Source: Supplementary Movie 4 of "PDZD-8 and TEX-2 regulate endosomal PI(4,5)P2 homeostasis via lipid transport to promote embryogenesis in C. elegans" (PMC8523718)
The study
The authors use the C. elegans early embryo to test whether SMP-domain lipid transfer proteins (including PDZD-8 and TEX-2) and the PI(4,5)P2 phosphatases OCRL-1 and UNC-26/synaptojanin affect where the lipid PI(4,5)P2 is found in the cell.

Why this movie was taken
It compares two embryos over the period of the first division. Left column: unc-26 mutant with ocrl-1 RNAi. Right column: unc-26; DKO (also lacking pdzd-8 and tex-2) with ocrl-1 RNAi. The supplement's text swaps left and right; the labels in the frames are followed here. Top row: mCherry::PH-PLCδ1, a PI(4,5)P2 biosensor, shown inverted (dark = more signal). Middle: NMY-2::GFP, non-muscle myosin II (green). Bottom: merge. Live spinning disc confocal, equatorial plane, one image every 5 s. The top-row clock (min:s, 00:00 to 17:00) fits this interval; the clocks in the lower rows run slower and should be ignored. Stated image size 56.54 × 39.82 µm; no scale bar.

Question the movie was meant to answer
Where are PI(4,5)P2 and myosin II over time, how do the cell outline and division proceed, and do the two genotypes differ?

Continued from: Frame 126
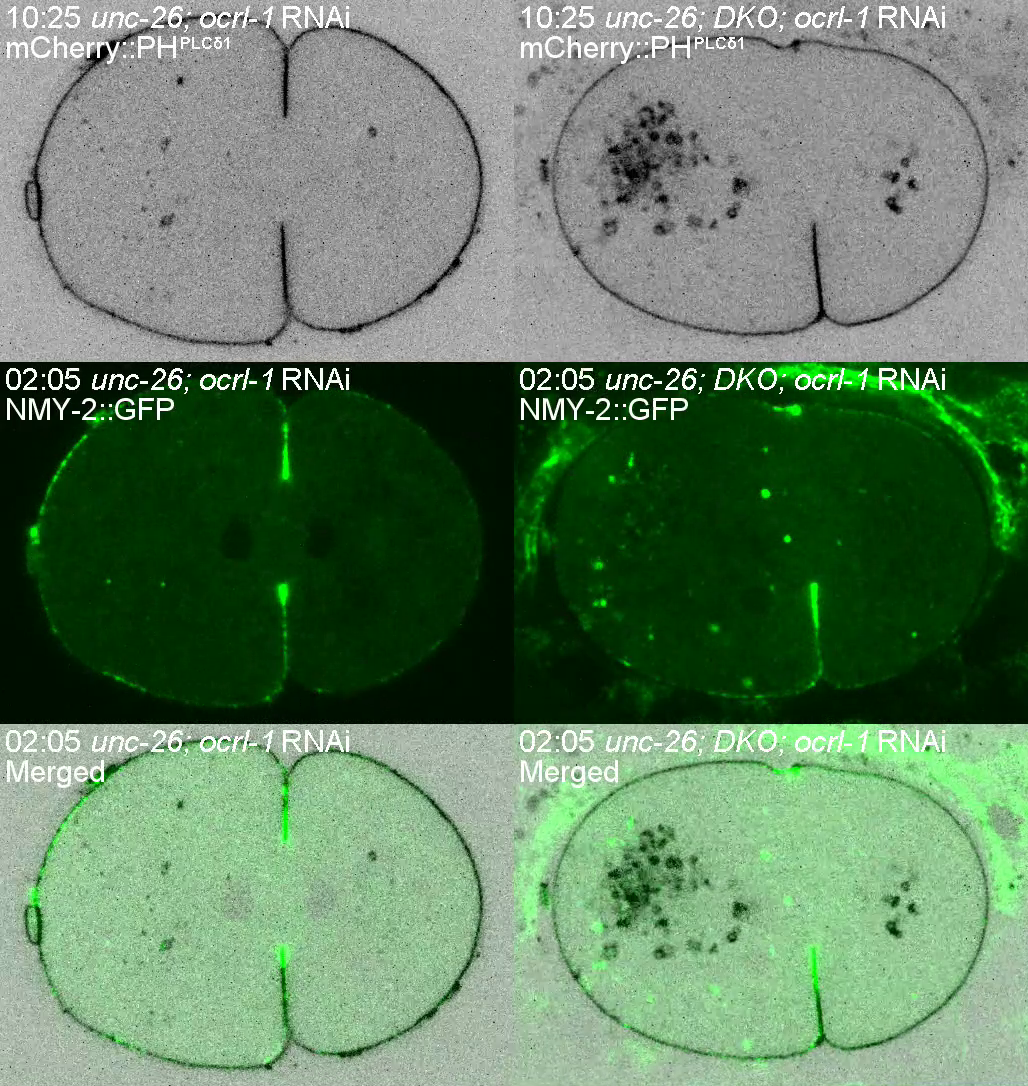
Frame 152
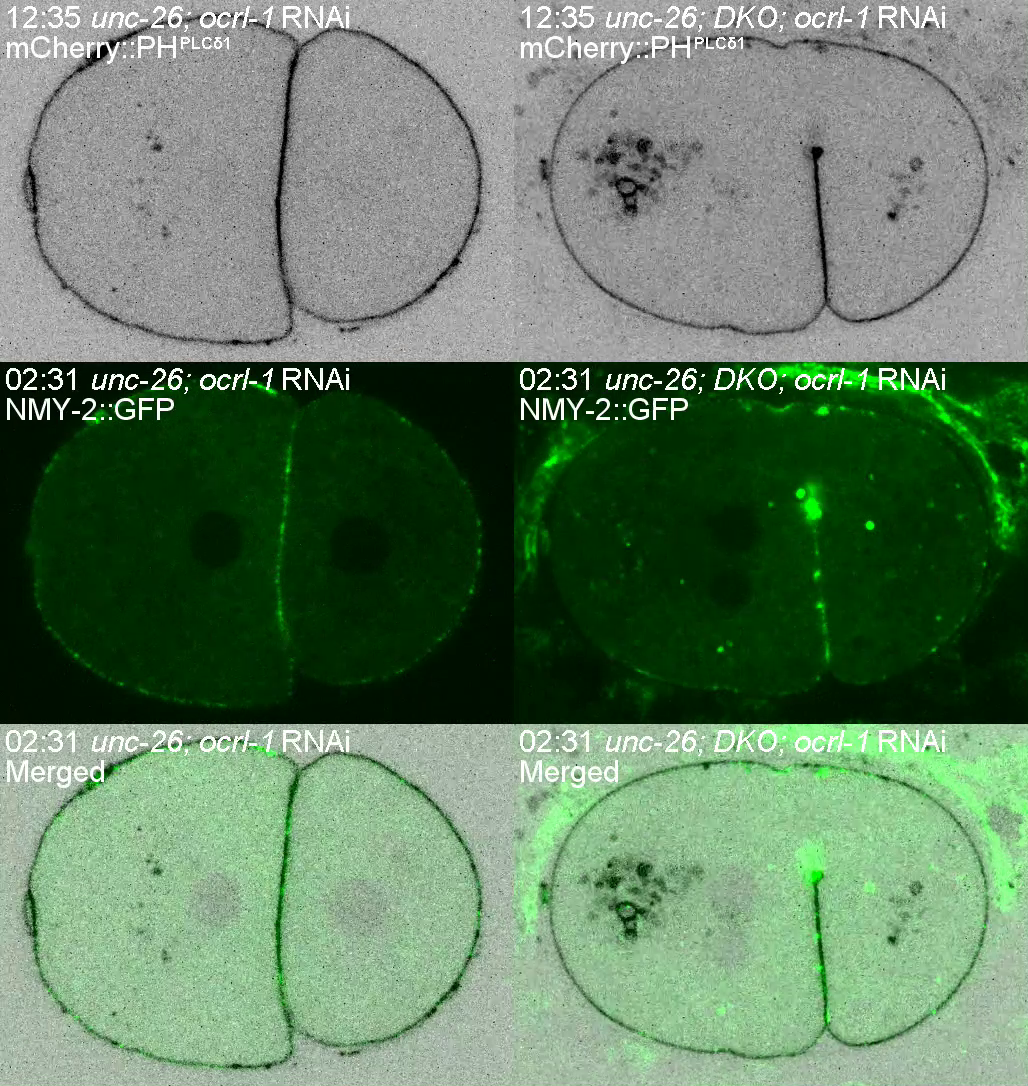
The left embryo finishes its first division while the right furrow slows before crossing the cell. On the left, opposing membranes meet by 10:45; NMY-2 briefly brightens along the new boundary, then thins to fine foci, consistent with ring disassembly. Both daughter nuclei swell and move apart.

In the right embryo, the one-sided furrow goes from about a third to just over 60% of the width, mostly before 11:50, then stands still. The opposite dip flattens, so an asymmetric start alone no longer seems enough to explain the lag. NMY-2 piles up in coarse clumps at the tip, where PH-PLCδ1 also swells, suggesting ring contents gather there without closing efficiently. Two NMY-2-poor areas, probably nuclei or separate nuclear lobes, appear in the anterior half, both visible by about 11:45. No full-sized posterior nucleus is evident, perhaps because it is out of plane, but a disc only about 1.5 µm wide beside the furrow base excludes NMY-2 and lacks PH-PLCδ1; it could be a micronucleus or an organelle.

PI(4,5)P2 stays on both plasma membranes. The right anterior vesicles compact, and the hollow rings now reach about 2 µm, possibly through fusion, and carry little NMY-2. The left has only faint puncta.

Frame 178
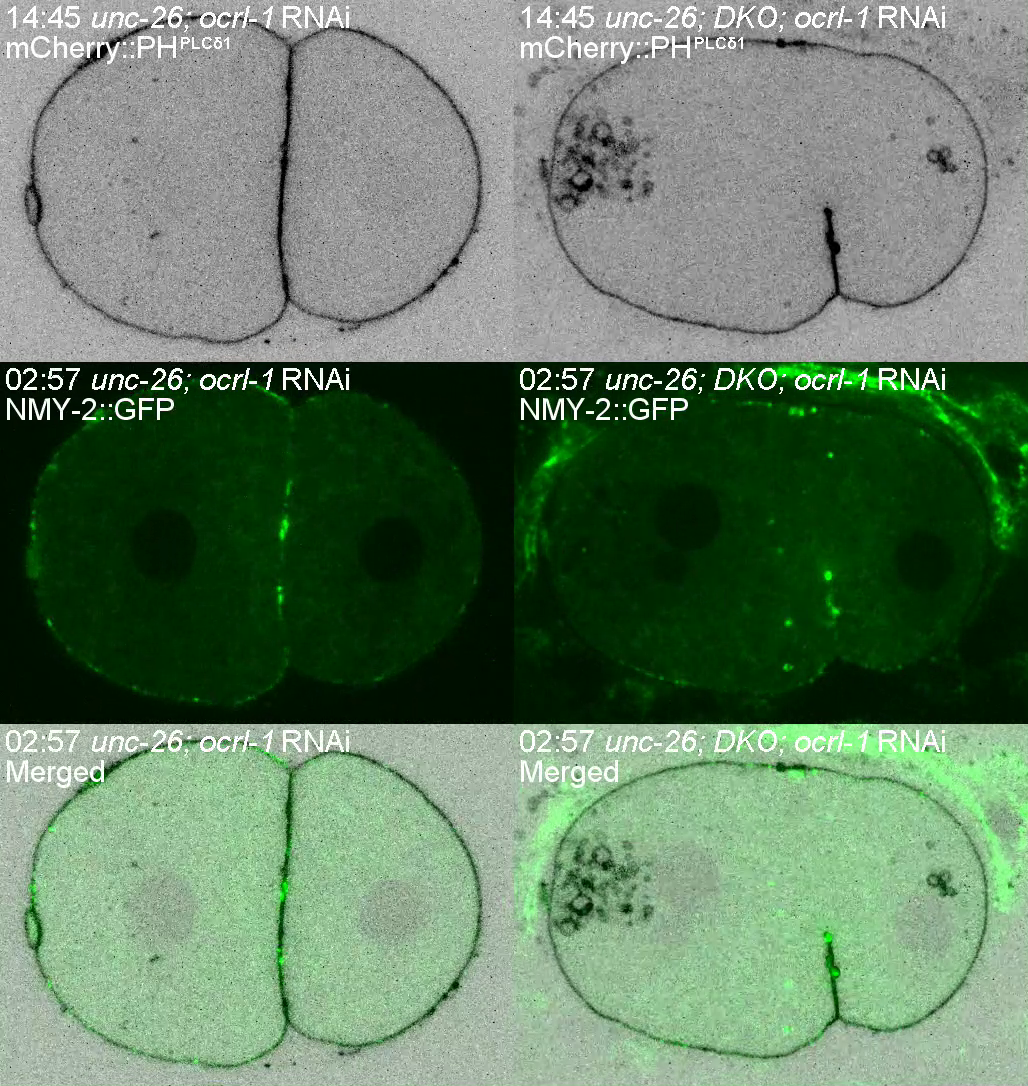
The right embryo now fails cytokinesis: its one-sided furrow stops and backs out, so both poles still share one cytoplasm. Between 12:40 and 13:00 a cluster of PH-PLCδ1-positive blobs gathers around the tip while NMY-2 there rises to its peak at 12:55. Both collapse by 13:20, NMY-2 by nearly 90%, as the tip first slips back; a focus change may sharpen this step. Some NMY-2 returns and the furrow holds until about 14:00, then loses most of it by 14:20 and shortens to about 40% of the cell's width by 14:45. Retreat therefore tracks myosin loss, so the ring probably loses its hold on the membrane. Competition for myosin by the vesicles is an unlikely cause, because they shed most of theirs before furrowing; disturbed membrane lipid, the displaced spindle or poor closure on the opposite side could contribute.

A posterior nucleus emerges by 14:00, so its earlier absence was probably out-of-plane position; chromosomes do seem to have separated. The anterior half keeps a large and a small nuclear lobe, perhaps unfused sets, including the small extra body seen before mitosis, or missegregation. Both PI(4,5)P2 vesicle groups move poleward, the anterior one loosening into distinct rings.

The left boundary holds while its NMY-2 breaks into patches. AB, the anterior daughter, gains cortical NMY-2, its nucleus swells, and the faint puncta dwindle.

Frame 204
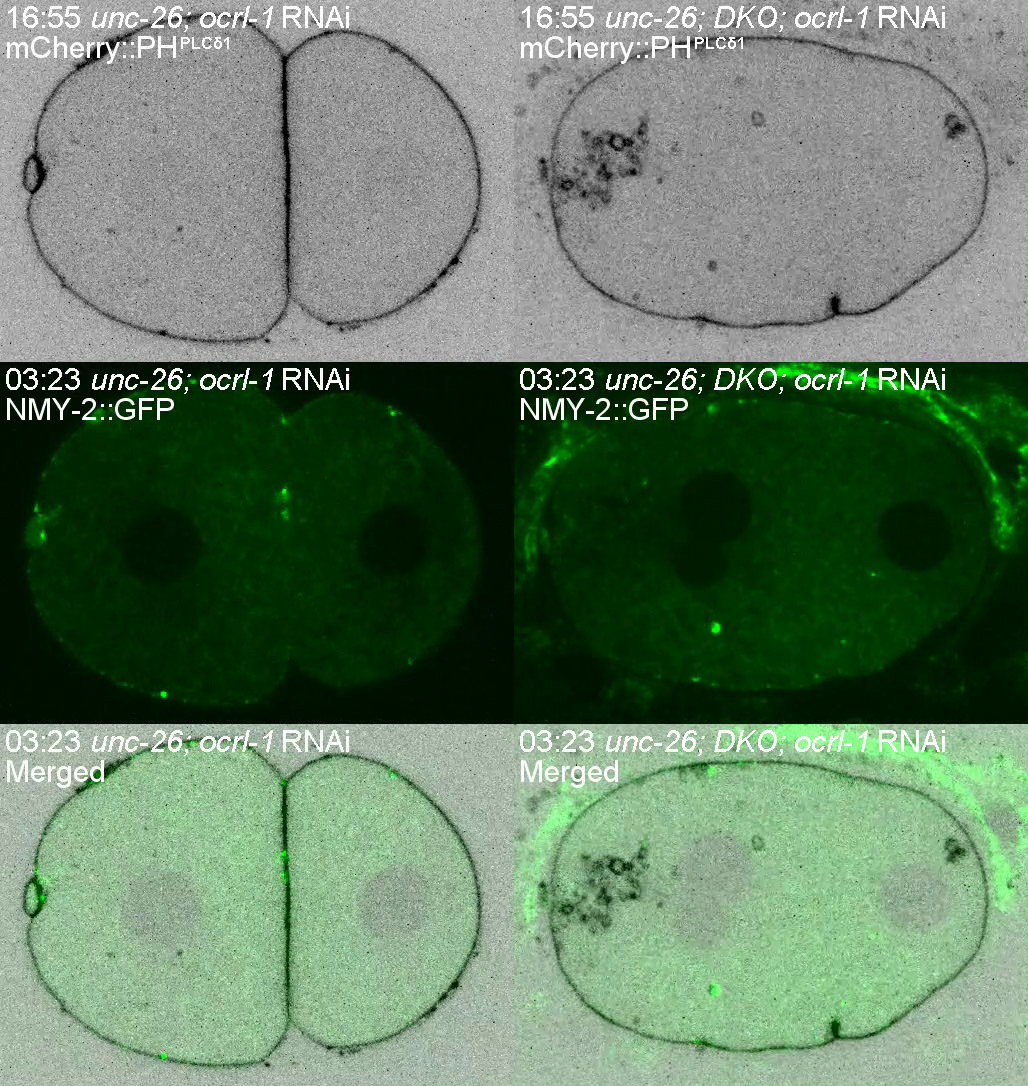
The right zygote has almost completely undone its division and is now a multinucleate single cell. The furrow shrinks steadily from about 40% of the cell's width to a stub of roughly 2 µm, and the notch in the outline flattens. Small NMY-2 foci linger at the tip until about 16:00 and then disperse, so no ring is left to hold the membrane. Its three NMY-2-free nuclear areas, including the small anterior lobe, grow further, the posterior one levelling off at about 8 µm, so nuclear regrowth continues despite failed cytokinesis.

PI(4,5)P2-bearing vesicles persist at both ends, with a few now isolated. A bright NMY-2 body in the anterior half coincides with a PH-PLCδ1 spot at 16:55, so at least one such body may carry this lipid.

On the left, AB and P1 stay separated by a continuous PI(4,5)P2-lined boundary as its NMY-2 thins, and their interiors remain almost clear. The anterior membrane loop fades and returns at the same site, with AB indented around it, so it is probably a polar body moving through focus.

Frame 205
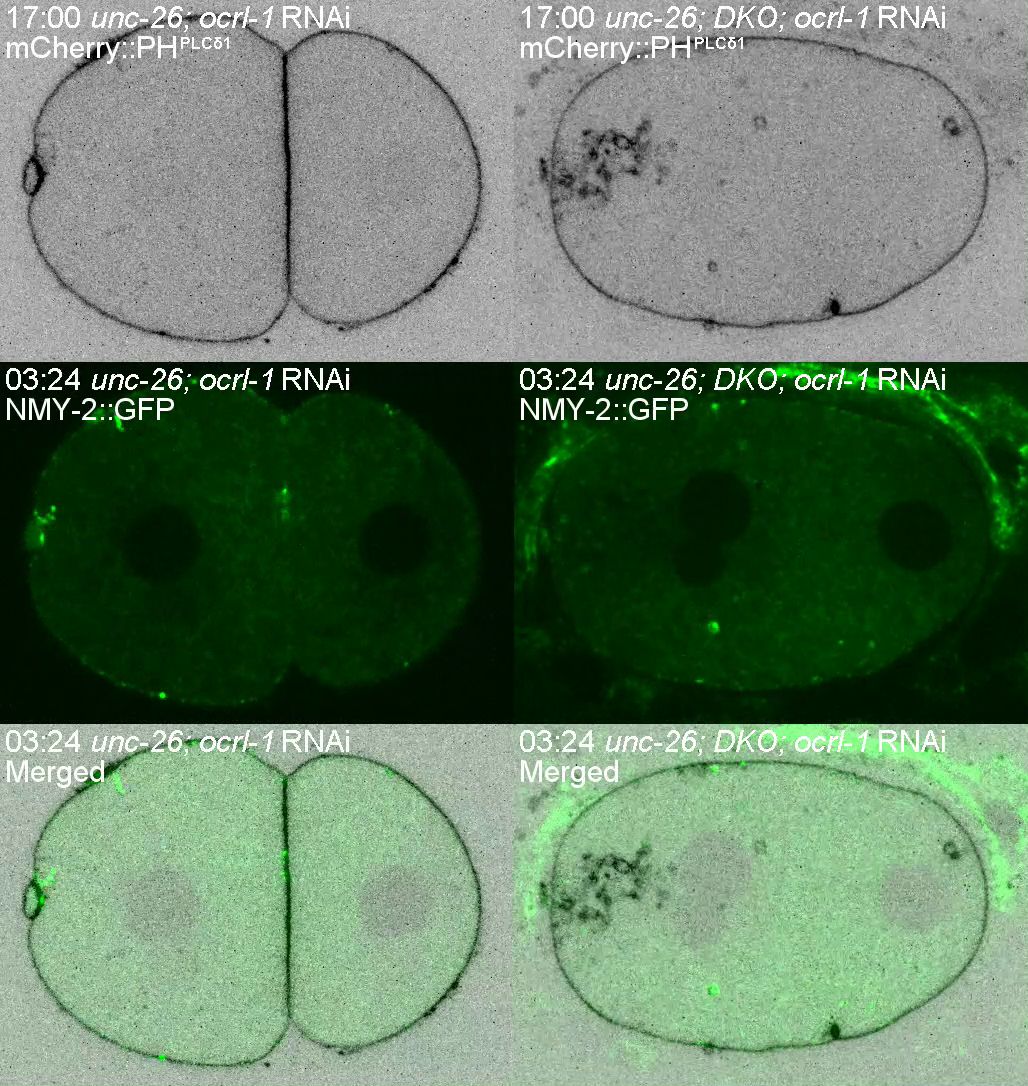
Both embryos hold their end states over this last 5 s. AB and P1 remain separated by a continuous PI(4,5)P2-lined boundary with a fading NMY-2 patch, while the right zygote keeps three interphase-like nuclear areas in one cytoplasm, with only a PH-PLCδ1-rich stub of furrow that has no NMY-2 focus.

In the right embryo, the bright NMY-2 body again coincides with a PH-PLCδ1 spot, which now looks like a small ring. This strengthens the idea that the body is a PI(4,5)P2-bearing vesicle with myosin on it. Most vesicles in the anterior cluster lack obvious NMY-2, however, so the lipid alone is probably not enough to retain myosin. The posterior vesicles shift slightly, no more than drift or focus would explain.

Overall, plasma-membrane PI(4,5)P2 persists in both embryos, but extensive internal accumulation and failed cytokinesis occur only in the one also lacking PDZD-8 and TEX-2. One embryo per genotype cannot show that the vesicles caused the failure.

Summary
PI(4,5)P2 normally marks the plasma membrane and helps recruit the cortical machinery that divides the zygote. OCRL-1 and UNC-26 remove it; PDZD-8 and TEX-2 probably help keep it off internal membranes. In the unc-26; ocrl-1 RNAi embryo, a pseudocleavage furrow relaxes after about 01:50, pronuclei meet by 02:50 and centre, and nuclear envelopes break down from about 05:00. Chromosomes separate at about 07:30, furrows begin near 08:15 and meet by 10:45, leaving AB and P1 separated by a stable boundary.

In the embryo also lacking PDZD-8 and TEX-2, pronuclei meet by 03:10 but then move about 6 µm further posteriorly. PH-PLCδ1-positive membranes accumulate anteriorly from 03:25 to 04:45, many resolving into hollow vesicles, with NMY-2 among them until about anaphase. Vesicle groups later occupy both ends. A mainly one-sided furrow stalls at just over 60% of the width, slips back after about 13:00 as NMY-2 at its tip collapses, and retracts fully after 14:00. By 17:00 only a stub remains, and three nuclear areas share one cytoplasm.

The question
The movie answers partly. It clearly shows that both embryos keep PI(4,5)P2 at the plasma membrane, but only the one also lacking PDZD-8 and TEX-2 builds large internal pools (05:35, 08:15). NMY-2 is cortical and then concentrates at the furrow in both; in that embryo it also appears among and on some vesicles. The left embryo divides, whereas the right fails (14:45, 17:00). This supports lipid transfer proteins and phosphatases jointly restricting PI(4,5)P2. One embryo per genotype cannot establish how often this happens, though a second embryo of the right-hand genotype, in the study's CAV-1::GFP movie, also forms an anterior vesicle cap and a one-sided furrow that retracts. Neither shows that vesicles cause the failure. Neither wild type nor DKO alone is shown here, so synergy is untested in this movie.

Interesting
First, vesicle-associated NMY-2 falls to about a quarter between 06:45 and 08:15, around anaphase, although PH-PLCδ1 persists. Myosin recruitment may need a cell-cycle-dependent signal, such as RHO-1 activity, besides the lipid. In the study's close-up movie, one vesicle gains and loses NMY-2 within about 30 s while keeping its lipid, so binding can also be brief. I am confident of the loss and unsure of the cause. Imaging actin and a RHO-1 sensor, with ECT-2 depletion, would test it.

Second, vesicle groups separate modestly along the spindle axis, from about 14 to 17-20 µm, and end near the poles, suggesting transport by centrosomal microtubules. Bulk flow is an alternative, so confidence is moderate. Co-imaging tubulin and the vesicles, with brief dynein inactivation, could distinguish them.

Third, the right embryo's joined pronuclei move away from the centre, whereas normal pairs move toward it (PMC5838244). A third, 3 µm NMY-2-free body accompanies them before mitosis, and a small extra nuclear lobe forms afterwards. A meiotic error leaving an extra nucleus, or disturbed spindle positioning, could explain these, but individual variation is possible. I am fairly sure of the movement and unsure of the body's identity; histone and tubulin markers in many embryos would test this.

